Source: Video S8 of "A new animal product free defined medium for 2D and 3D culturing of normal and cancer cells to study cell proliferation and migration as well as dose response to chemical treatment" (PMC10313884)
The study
The authors describe a serum-free culture medium containing human proteins instead of animal-derived products, and test it with several cell lines in growth, drug-response and migration assays.

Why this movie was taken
It is one of a set of spheroid films. Human pancreatic cancer MiaPaCa-2 cells and human cancer-associated fibroblasts (CAFs) were mixed, grown as spheroids for 5 days, then placed on flat culture plastic for 24 h before filming. No drug was added. Imaging is label-free phase holographic microscopy (HoloMonitor M4): false colour follows the phase shift of light, so thick cell parts show up and very thin parts may be invisible. No marker separates the two cell types here. Single panel, the field set at the edge of a spheroid. Stated timing: one image every 5 min for 48 h; the file has 494 frames, fewer than that implies. No clock or scale bar.

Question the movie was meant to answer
How do cells at the edge of a mixed cancer cell/fibroblast spheroid behave over time in this medium, and do they move, how, and how fast?

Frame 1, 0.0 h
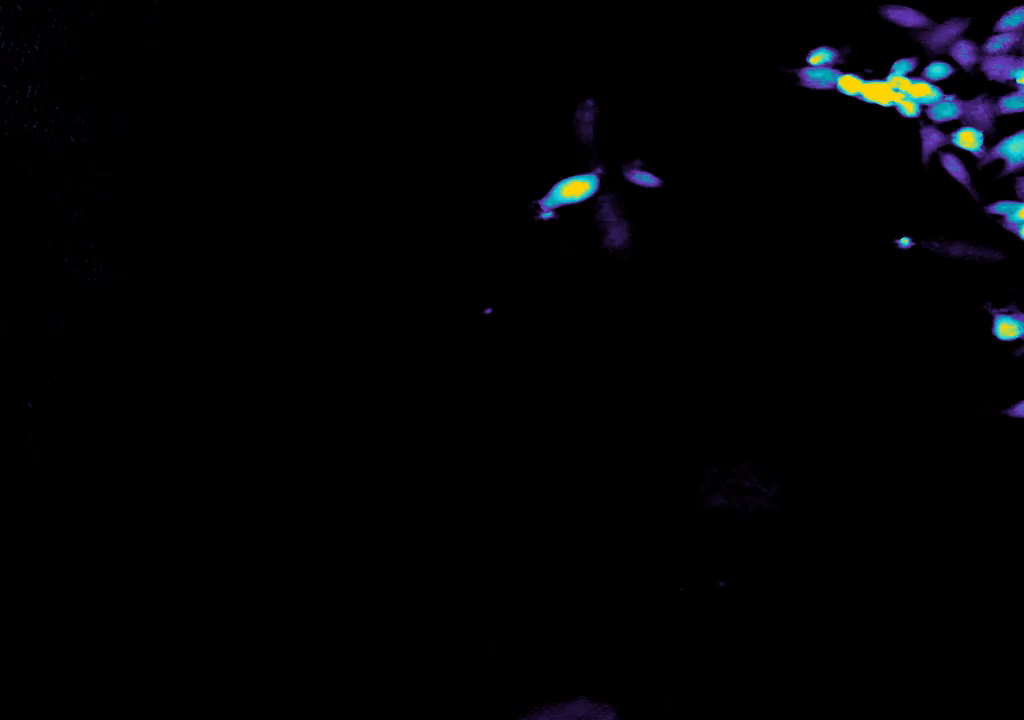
The spheroid is a mixed tumour model: MiaPaCa-2 pancreatic cancer cells and the fibroblasts (CAFs) that in real tumours deposit matrix and supply growth factors. Once the spheroid touches plastic, its rim cells can trade cell-cell adhesion for adhesion to the substrate, using actin-driven protrusions and integrin contacts to crawl outward. MiaPaCa-2 is usually classed as mesenchymal: in one study its spheres lacked E-cadherin, and mesenchymal lines spread from spheres as individual cells (PMC10690954), although another study did detect E-cadherin beside vimentin (PMC4756684). They may therefore leave singly rather than as a sheet. The movie tests whether this happens in the animal-free medium, and how fast.

After 24 h on plastic, the edge is already loose. Separate spindle-shaped and polygonal cells with gaps between them suggest weak cohesion, while a compact chain of cells gives a much larger phase shift, so these are rounded or piled up. A small group of about four cells sits well ahead of the edge, one of them thick and the others flatter. They probably migrated there, though they could have been shed and then attached. A few faint, long or broad cells are spread very thin; they may be CAFs, but shape alone cannot prove it. Most of the plastic looks free of cells, although very thin lamellae could be missed. Movement and division cannot be judged yet.

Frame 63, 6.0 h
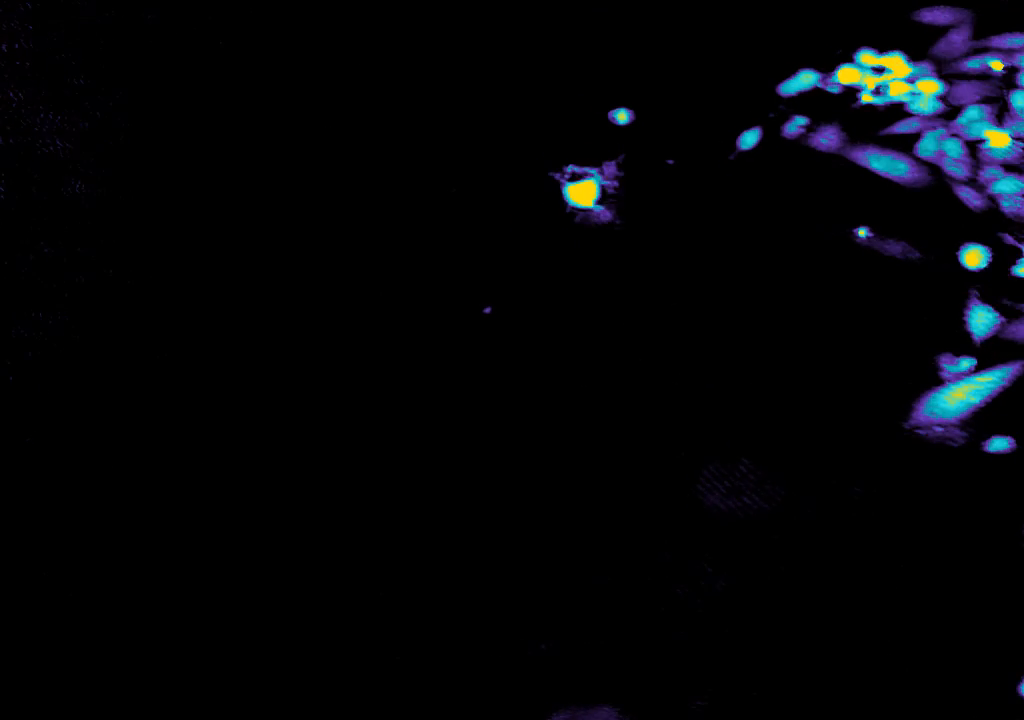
The spheroid rim is shedding cells that crawl outward, mostly one by one, as expected for weakly cohesive cells. Below the compact cluster, small cells separate and advance, with gaps opening between them, but the foremost moves mainly between about 2 and 5 h and then stalls, so migration is intermittent. Further along the rim, a very large spindle cell enters by 3 h and slowly pushes a thin lamella ahead. It could be a CAF or an outsized MiaPaCa-2 cell. The faint elongated cell also creeps outward, shortening as it goes.

The thick cluster loosens, probably as contacts exchange, but stays largely in place. The outpost does not advance: its thick cell rounds up with ragged protrusions and its flat neighbours shrink, suggesting adhesion is being lost. Several hours rounded is long for mitosis, so stress or poor attachment is possible. No division is clear. The broad striped patch on the bare plastic never moves and may be an interference artefact rather than a spread cell, as I had allowed.

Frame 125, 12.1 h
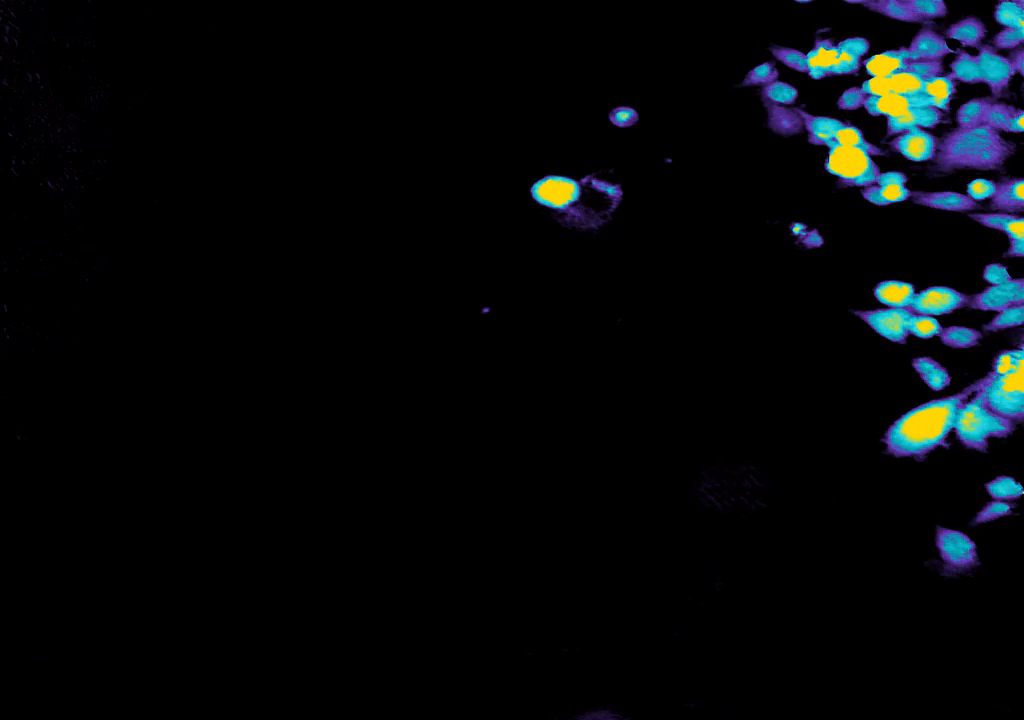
The spheroid is now feeding a broader outflow, with cells advancing as loose streams that make and break contacts rather than as an intact sheet. The mid-rim group grows to about five cells and pushes outward, and further along new cells enter, the leader covering about one body length from 10 to 12 h. Beneath the thick cluster, however, the foremost scout turns back and rejoins its neighbours by about 9 h, so migration is not steadily outward and this part of the front gains little.

The flat spindle cell there holds its shape until 10.4 h, then rounds and thickens within about 10 to 15 minutes and stays thick beyond 12 h. This fast rounding fits mitotic entry, but sudden detachment is possible and no daughters are seen. The giant spindle cell shortens and thickens while creeping forward, probably pulling in its rear.

The outpost's thick cell first thins, its dense core losing about a quarter of its area at 7 to 8 h among ragged strands, then compacts again by 9 h and shifts slightly off the remnants. Rounding that reverses and returns argues against one long mitosis. The faint cell keeps moving but shrinks, so it may be failing or a cell fragment.

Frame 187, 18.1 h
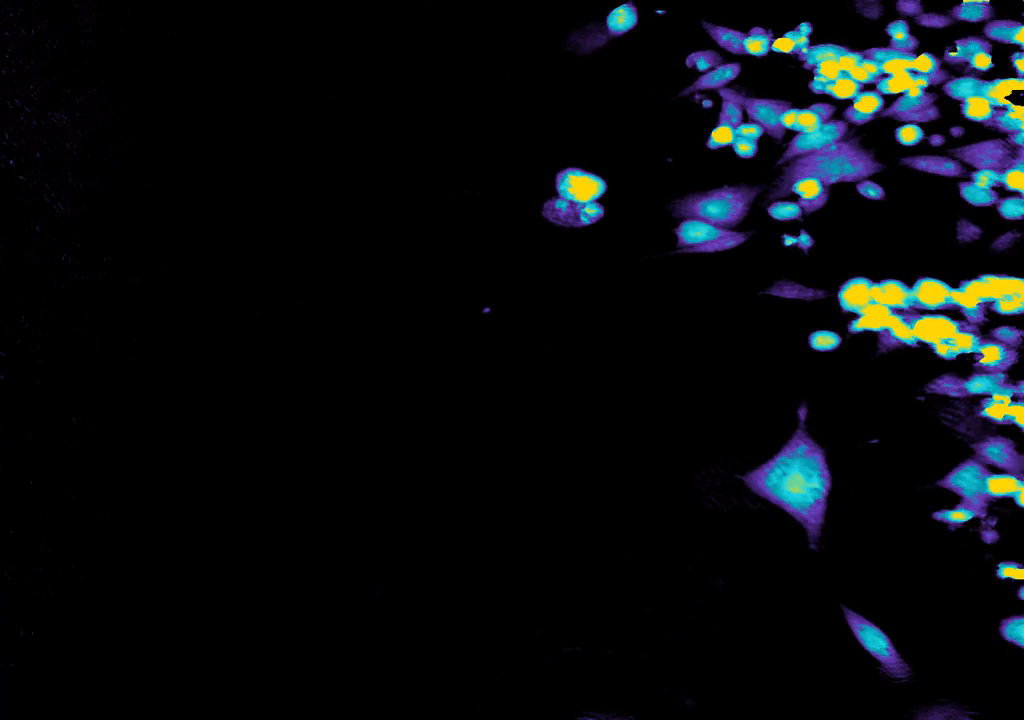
The outflow speeds up this interval as cells below the thick cluster re-spread and crawl. That stalled stretch of front breaks out between about 14 and 15 h, and two flat cells side by side now lead it. The cell that rounded earlier merges into a lobed clump around 13 h; the leading pair could be its daughters, but no cleavage is seen.

The giant cell breaks its last rim contacts by 13 h, compacts, then re-spreads into an angular shape with pointed processes, moving roughly a body length outward. This fits rear release by contractility followed by renewed adhesion; no daughters appear, though failed division is possible. A smaller neighbour also elongates and travels alone.

The mid-rim group instead becomes crowded rows of thick, rounded cells and barely advances, though one thin cell slips ahead. So many at once argues against mitosis and suggests weak attachment or stress.

The outpost's dense cell pivots around its remnant. A scout from the upper rim touches the outpost's small round neighbour with a thin process at about 15.6 h; the neighbour shrinks within minutes to a compact body, which stays on the process and moves back with it by 17 h. The contact probably pulled it loose, and it may be a dying cell or fragment. The faint "cell" has stalled as separate pieces, probably a fragment.

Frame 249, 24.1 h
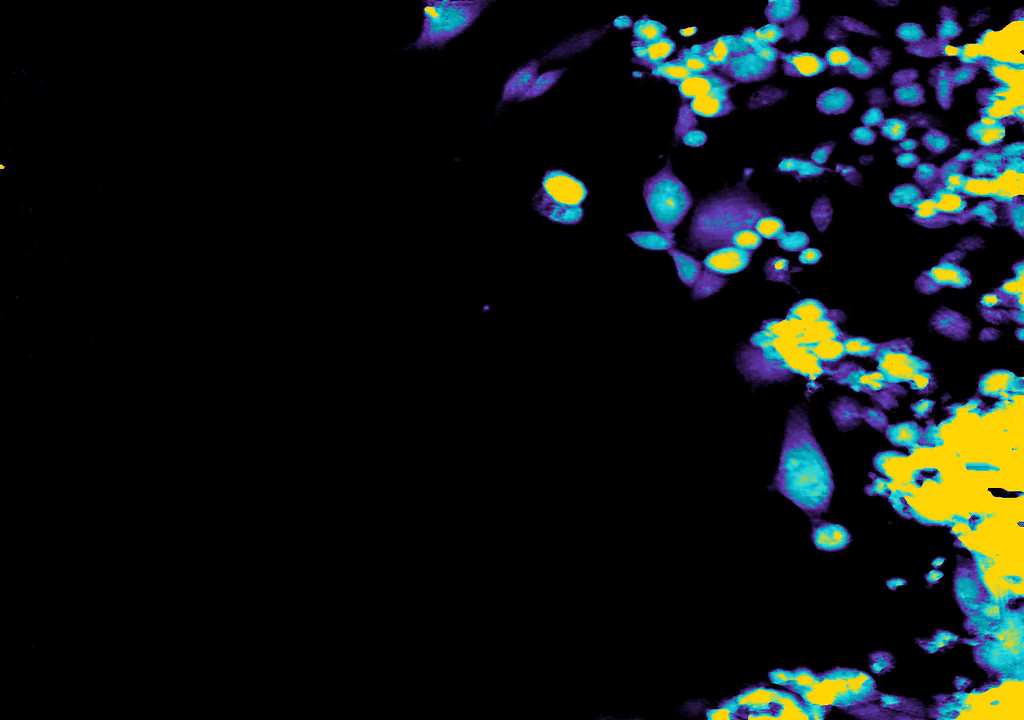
Cells at the front are now proliferating as well as migrating. A scout ahead of the rim rounds by about 20 h, becomes two small cells by 21 h, and these flatten side by side by 24 h. One of the leading pair does the same between 19 and 21 h. These are the first convincing divisions, and their roughly one-to-two-hour timing strengthens the case that the outpost's cell, still dense and pivoting in place, is not mitotic.

The upper cluster loosens into separate cells. The mid-rim rows instead pack into a clump that moves outward, with a flat cell emerging at its front by 24 h, so I was wrong to see them as simply stalled; spread cells may be carrying rounded ones.

From about 21 h a far thicker mass advances behind them, probably the spheroid body spreading or being pulled out by attached cells. The giant cell hardly travels, then retracts its side process, while its spindle neighbour has probably rounded beside it.

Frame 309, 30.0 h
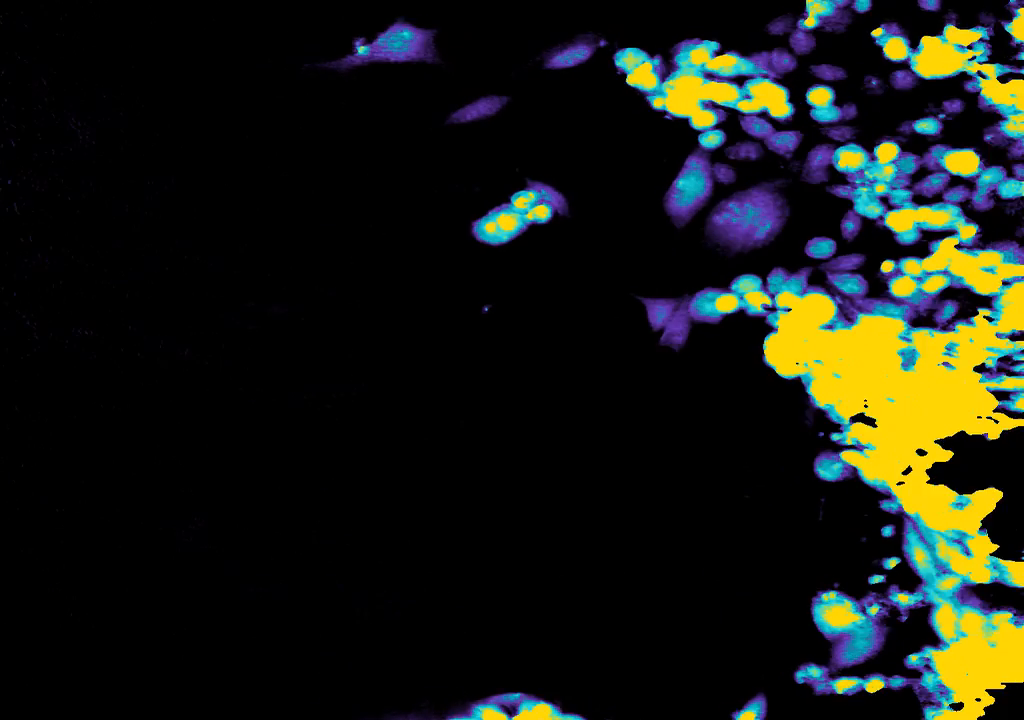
The spheroid body is now advancing as a piled-up mass, overtaking its own scouts. It fuses with the mid-rim clump by about 28 h and reaches the giant cell, which loses its spindle shape and disappears at the mass's edge between 28 and 29 h, either overrun or pulled in. Neighbour contacts and traction by attached cells probably drive this spreading. Dark patches inside are probably tissue too thick to measure, not gaps.

Elsewhere, single cells still lead. One scout pushes a long thin process ahead from about 27 h, and the recent daughters move apart. Rounded cells line up between two small flat leaders and the mass, forming a chain that may carry them forward. A thick cluster lower down travels several cell widths outward, so cohesion does not prevent movement.

A thin cell crawls to the outpost by 27 h and stays stretched out from it. At about 28.3 h it snaps into a ball against the dense cell, which becomes elongated and lobed within the same few minutes; the thin cell re-spreads on its flank by 30 h. Release of tension between two attached cells, exposing bodies that had been stacked, fits this speed best. Blebbing or delayed division remains possible.

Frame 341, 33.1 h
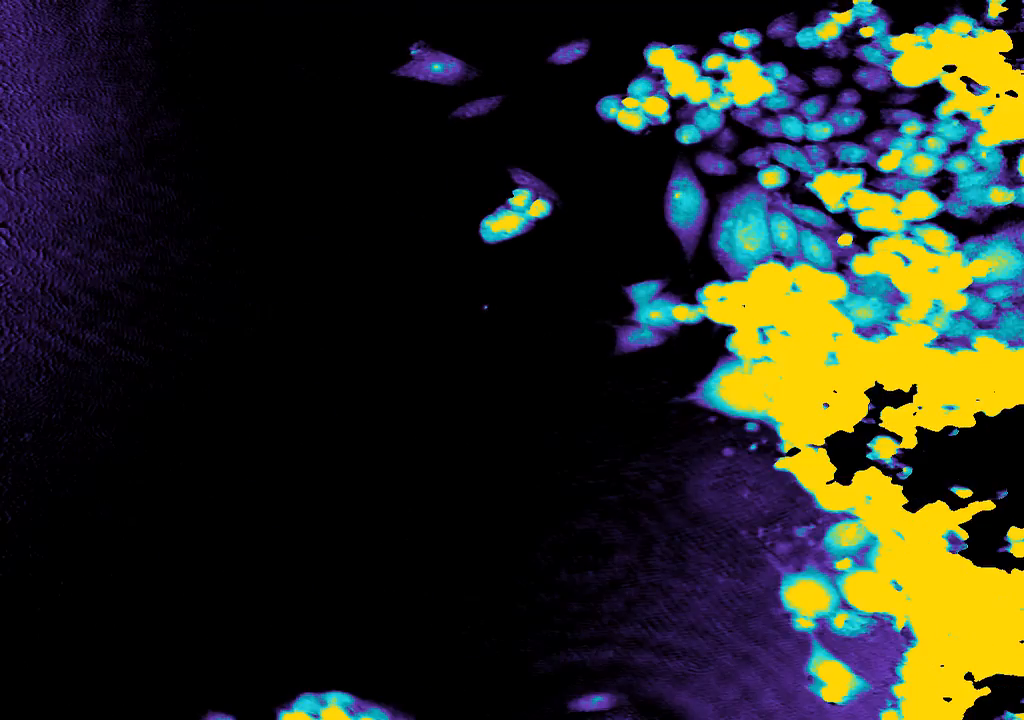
The spheroid body keeps spreading as a cohesive lobe, advancing two to three cell widths and absorbing most of the rounded chain. A cell under this lobe spreads from about 30.5 h and by 33 h holds a pointed lamella outward, probably gripping the plastic to help pull the mass. The two small leaders gain a flat neighbour and gain little ground.

The lower cluster moves faster and more steadily, over one cluster width in three hours, leaving a flat cell behind, so cells that keep their contacts can outpace single ones. The farthest scout's body instead retreats toward the spheroid with its process behind it, so the process I called leading now acts as a trailing tail. The outpost's cell stays lobed without separating, making delayed division less likely.

A faint, nucleus-like oval below the lobe at 31.5 and 33.1 h may be a very thin spread cell, possibly a CAF, exposed only when the phase baseline rises; that shift also makes thickness changes unreliable.

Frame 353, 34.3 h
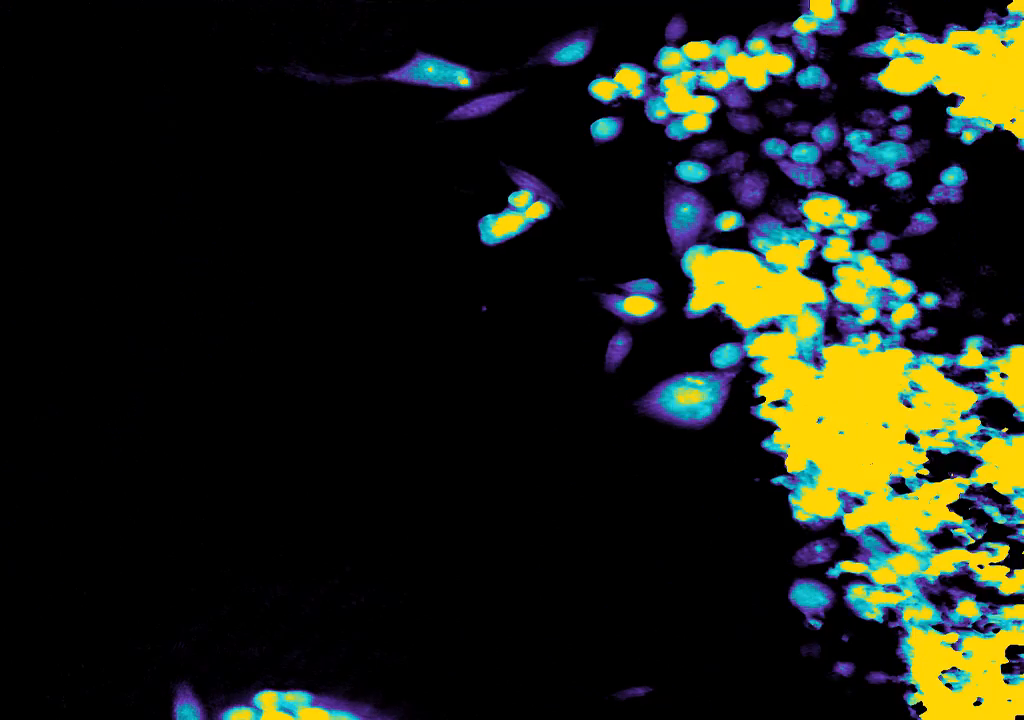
The big cell under the lobe pulls free of the spheroid and becomes a single migrant. It has separated except for a narrow bridge by about 33.7 h, then moves roughly a third of its length outward, and its pointed rear is all that reaches back by 34.3 h. The lobe does not follow it, so it was probably not hauling the mass, as I suggested. Its size raises the possibility that it is the giant cell lost at this edge earlier.

The lobe's upper side does the reverse: a broad flat cell contracts by 33.5 h and is then overridden or drawn in. The leaders lose their chain to the mass; a rounded cell shifts outward among them, either carried along or entering mitosis.

The lower cluster keeps advancing behind a flat leading cell, while the one it left crawls back toward the spheroid, so direction is not shared. The outpost and farthest scout hardly move. The faint oval drops out with the phase baseline, leaving its identity open.

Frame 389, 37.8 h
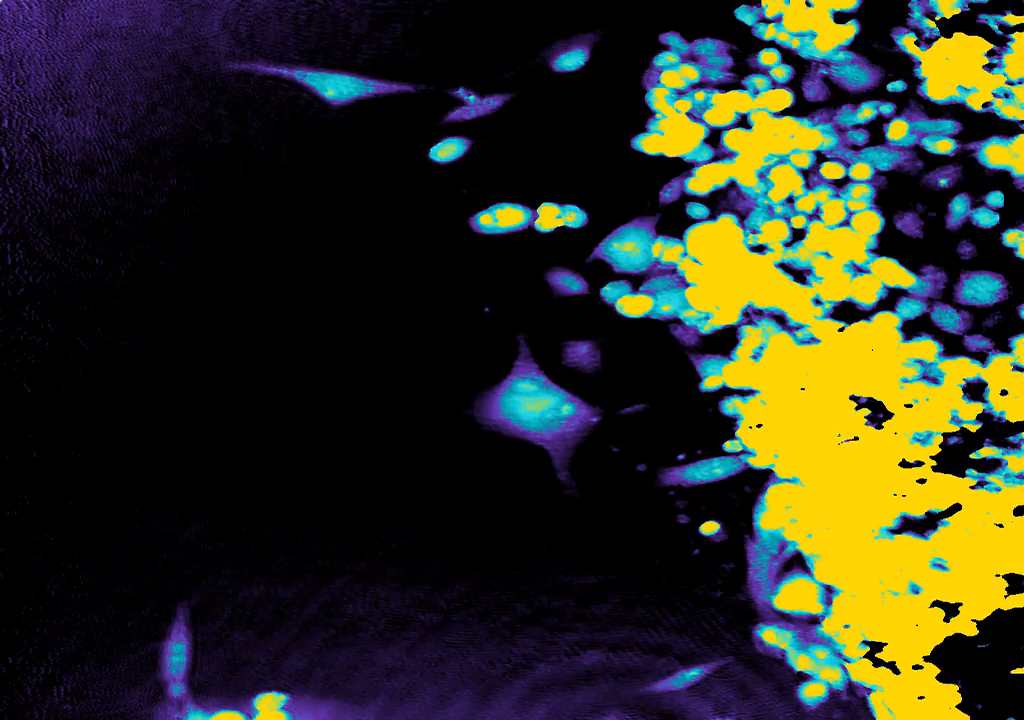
Cells that have left the spheroid now migrate independently, while the main mass advances much less. The big detached cell confirms its escape, crawling about one and a half body lengths outward. By 37.8 h it pulls pointed processes in several directions, which suggests it has lost a single dominant front.

A small rounded cell leaves the upper cluster, passes the outpost by about 36.6 h, then turns back after 37.2 h. It never visibly spreads, so it may be using an amoeboid-like mode, though weak attachment and drift are possible. The farthest scout advances along its long process by 35.4 h, falls back, then advances again, so that process was not merely a trailing tail.

The outpost's lobed mass stretches and separates into two bodies by 37.8 h; late division, fragmentation or parting of neighbouring cells could explain this. The rounded leader flattens by 36 h without clear daughters, weakening mitosis.

The spheroid's lower rim fills in and sends out flat cells, but the raised phase baseline at 37.8 h exaggerates this thickening.

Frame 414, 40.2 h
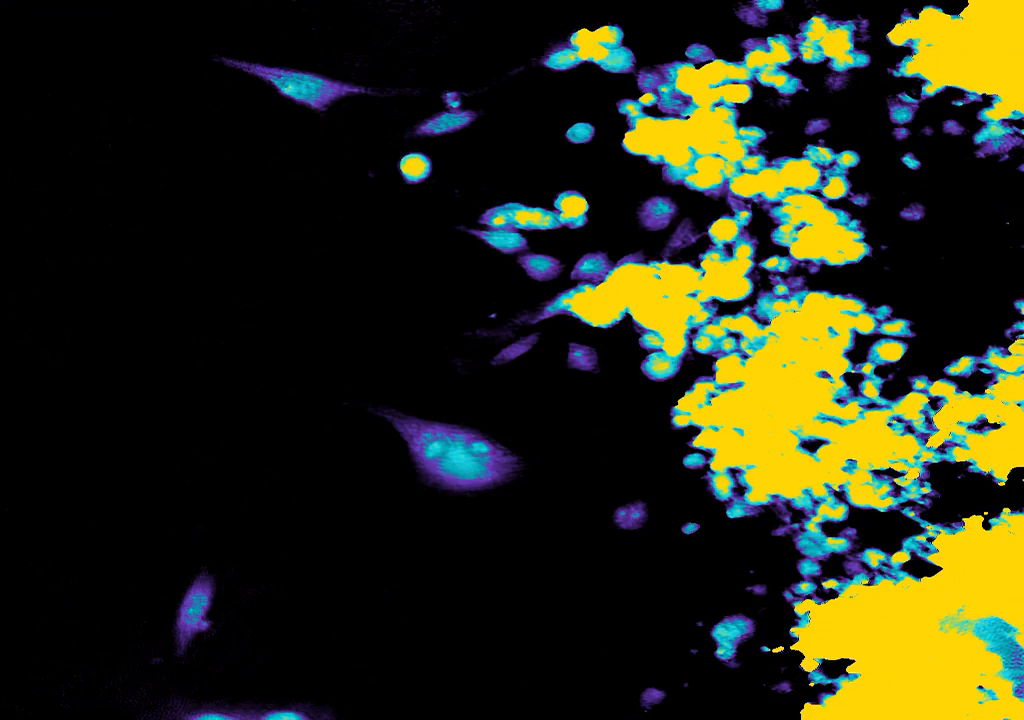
The mass is advancing again after its stall. Its angular mid-rim leader rounds up and thickens at about 38.0 h and then merges with it, either drawn in or overridden. The mid-rim pushes on by three to four small-cell widths and by 40.2 h sends pointed, thin processes ahead, while the lobe below gains one to two.

The big detached cell regains a single axis. It draws in its side process by about 38.4 h as a pointed front grows, while the process facing the spheroid becomes a long tail. That tail is still plain at 39.7 h and fades whenever the phase baseline falls, so the teardrop outline at 40.2 h need not mean retraction. The cell ends just under one body length farther out. Competing protrusions probably gave way to one dominant front. Two spindle or oval cells also part from the lower rim, one keeping a thin strand to it at 39.7 h.

A flat cell crawls from ahead of the mass to the outpost, fastest after 38.9 h, while a thick clump reaches the small cell above it by 40.2 h. Persistence remains low: the farthest scout backs up, then readvances after 39.4 h, and the small rounded cell moves out, then returns, still unspread. No division is clear.

